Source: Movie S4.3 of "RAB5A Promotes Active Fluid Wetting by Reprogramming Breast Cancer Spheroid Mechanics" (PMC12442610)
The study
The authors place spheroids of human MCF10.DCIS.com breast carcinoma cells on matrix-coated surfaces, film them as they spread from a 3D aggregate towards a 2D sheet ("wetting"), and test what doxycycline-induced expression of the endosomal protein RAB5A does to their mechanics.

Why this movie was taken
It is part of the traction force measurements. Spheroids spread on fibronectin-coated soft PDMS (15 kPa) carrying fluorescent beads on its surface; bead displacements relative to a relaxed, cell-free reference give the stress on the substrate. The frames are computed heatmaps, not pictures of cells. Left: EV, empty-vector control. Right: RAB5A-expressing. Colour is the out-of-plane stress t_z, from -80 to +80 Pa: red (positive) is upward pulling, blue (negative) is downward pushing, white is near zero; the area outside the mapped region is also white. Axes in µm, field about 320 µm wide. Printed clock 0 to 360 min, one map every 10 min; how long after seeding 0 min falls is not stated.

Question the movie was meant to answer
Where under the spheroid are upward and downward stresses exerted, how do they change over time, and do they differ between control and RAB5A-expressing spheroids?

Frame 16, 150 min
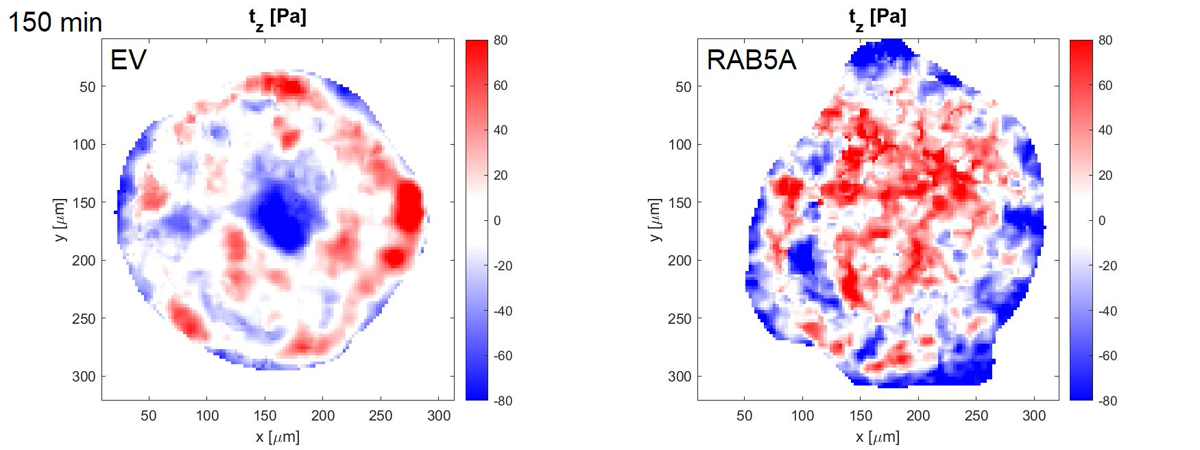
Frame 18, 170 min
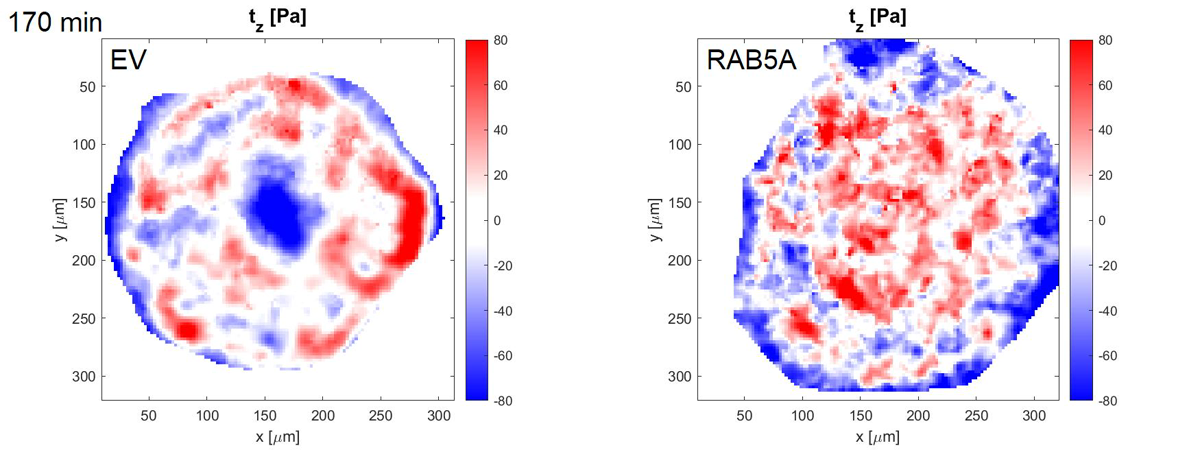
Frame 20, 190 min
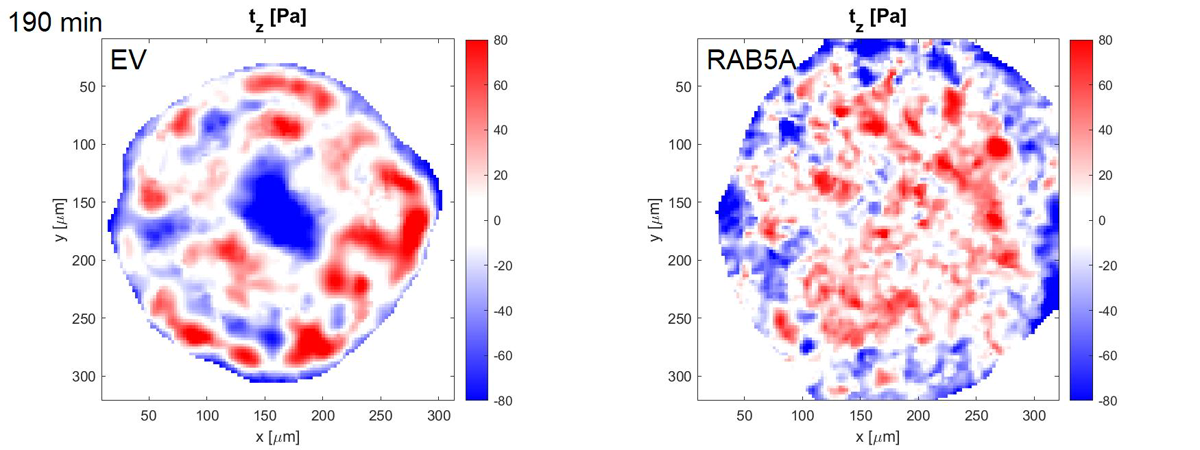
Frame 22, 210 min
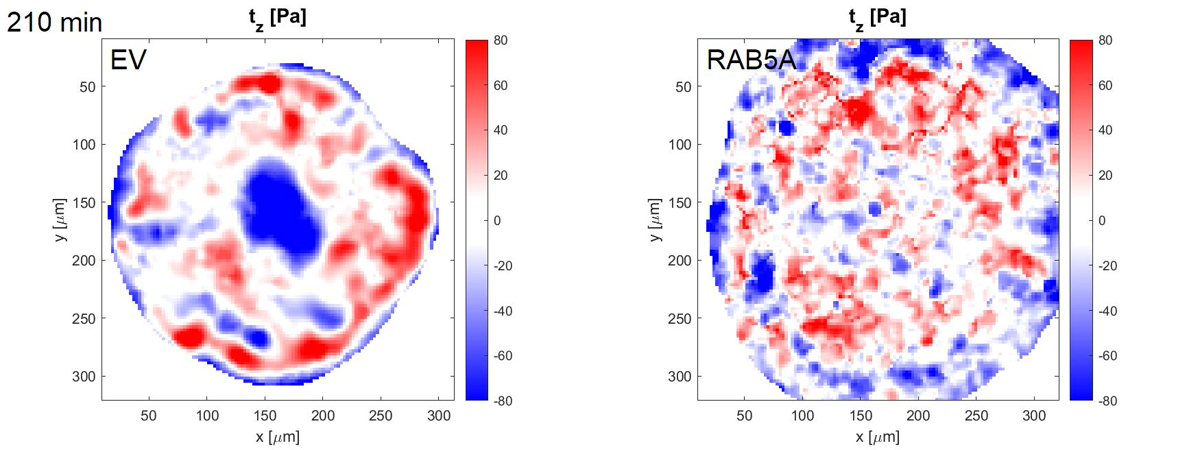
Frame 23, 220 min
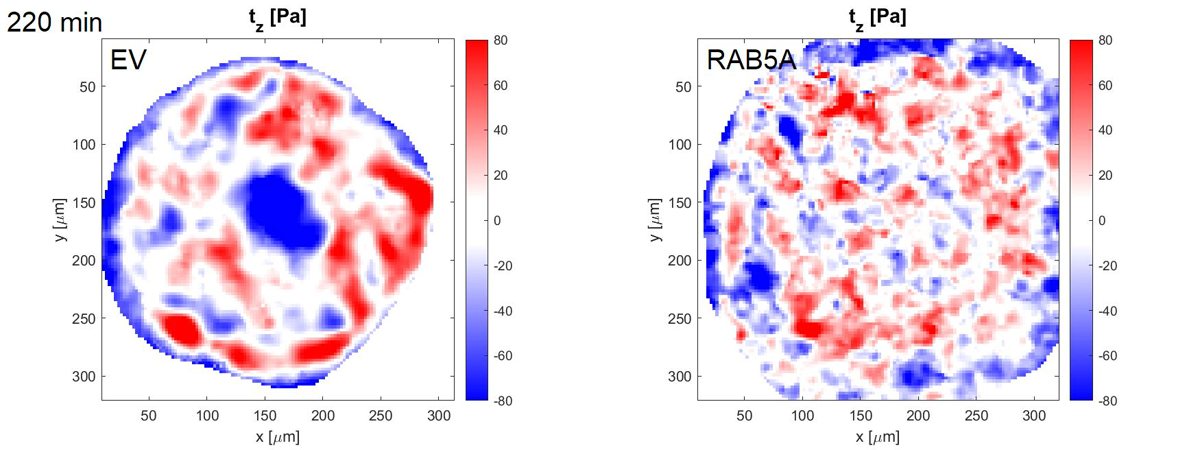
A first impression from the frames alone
A compact pressing patch appears to travel outward with the margin instead of staying put. Seen: a pressing patch roughly 30 µm wide sits near x=118 µm at 110 min, near 98 by 160 min, near 86 by 180 min, and near 60-65 at 200-230 min. It moves about 55 µm in 2 h and stays a few tens of µm behind the advancing edge. This revises the notes, which treated it as stationary and then dissolving. Its identity is least certain at 180-190 min, when it is diffuse. Inference: it could be a material object carried by tissue flow, such as a thick cell cluster, or a mechanical zone kept at a set distance behind the edge.

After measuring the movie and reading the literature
One pressing spot travels behind the spreading edge
In the one RAB5A tumour-cell spheroid filmed this way, a spot roughly 30-40 µm wide that presses down on the gel moves outward for about two hours, staying about 20 µm behind the advancing band where the edge pulls hardest along the surface.

What causes the patch could not be tested: there are no cell images for this spheroid between 2 h and 4 h, no raw beads and no second RAB5A spheroid. What can be tested is whether one pressing patch moves outward, and what it keeps pace with.

It moves. In 13 of 13 maps from 110 to 230 min a minimum of -46 to -73 Pa lies on one line from x=118 to 60 µm, at about 32 µm/h. It fades at 170-190 min, and a strict linker loses it after 180 min, so a swap of identity is possible. A null test shows which evidence counts. Outward drift is cheap: 447 of 480 arbitrary starting points drift outward, because pressing tracks are drawn to the rim. Staying below -45 Pa throughout, away from the rim, is not: all 67 interior starts that do so begin at this patch.

The mapped margin is a poor reference, seemingly 30-50 µm outside the visible cells if Fig. 4d panels are aligned. The companion in-plane movie gives a better one: the patch stays 20.5 +/- 4.0 µm inside the inward-pulling peak while that peak moves more than 60 µm. The sector's profile persists in front-following coordinates (0.78 at 50 min, 0.73 at 90), not in lab coordinates, and less under uniform dilation. With the all-round mean removed it still persists (0.72, 0.83), but so do 2 other of 24 sectors that do not press. Persistence behind the front is thus not special to pressing; the strength of pressing here is.

The likely reading is the known couple of a crawling edge, up in front and down behind, reported for single cells (PMC10799850, PMC3762859) and stated in the source paper. It is unusual in being local: the remaining circumference averages near zero at that distance. In-plane stress does not predict it, which argues against leakage in the calculation. A thick cluster or dome foot moving at front speed remains possible; at 2 h the patch falls near the dome rim.

The control spheroid has a weaker spot behind its left front that later lags, so no RAB5A effect is claimed. The paper prints the patch in Fig. 4d and averages over it in Fig. 4e without comment; its supplements hold no traction figure. This is one real, unremarked instance of a known pattern. Nuclei and tissue height imaged over the patch in several spheroids would settle its nature.

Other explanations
(1) A material object (thick cluster, foot of the dome, rounded cell) carried at front speed, about 30%, not separable here. FOR: if Fig. 4d brightfield has the same field of view, the 2 h patch lies near the lower-left rim of the dome, about 20 µm from a rounded cell; nuclei on glass move outward radially. AGAINST: no matching cluster seen at 4 h; registration unstated, uncertain by 20-50 µm. (2) Separate patches appearing and vanishing, about 10%. FOR: faint at 170-190 min, linker stops at 180. AGAINST: 13 of 13 maps at -46 Pa or deeper on one line, and no other interior path does this. (3) Artefact of the traction calculation, about 7%. AGAINST: trough against in-plane peak r=-0.18; t_z against divergence of in-plane stress -0.06 to 0.09. Not closed: bead tracking error, no raw beads. (4) Drift, fixed gel defect or display scaling, under 3%: opposite margins move apart and a defect would stay put.

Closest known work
PMC12442610 (source, opened): same data and the front-up / rear-down rule; patch displayed in Fig. 4d, never described or tracked. PMC10799850 (opened, passages), nearest outside paper: normal traction upward at the distal and downward at the proximal part of cell ends, read as torque at adhesions; same polarity, but single cells and short times. PMC3762859 (opened, passages): migrating cells pull up at front and back and push down under the centre; single cells. PMC6110746 (abstract only): locally raised traction and stress behind future leader cells in epithelial sheets; the abstract does not mention out-of-plane stress. Left as new: one multicellular, one-sector pressing spot followed for 2 h at a steady distance behind a spheroid's traction front. Searches covered open titles and abstracts only.

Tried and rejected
Stationary patch: lab-frame correlation negative. Uniform dilation: weaker than front-following at both lags. Outward drift of a greedy track as evidence by itself: not specific, 447 of 480 starts; only depth plus continuity is. General drift of the whole t_z pattern: about 8 µm/h at 60-80 µm and 19 µm/h at 100-120 µm radius, away from the patch, biased low by the limited search. In-plane leakage: no correlation. Ring-wide trough: not found. Sectors 95-115 and 120-140 gave no usable peak in a check but were included in a check with single-angle peaks. Cell speed from S1.2: percentile of cumulative tracks too crude, not used. Not varied: the assumed spheroid centre.

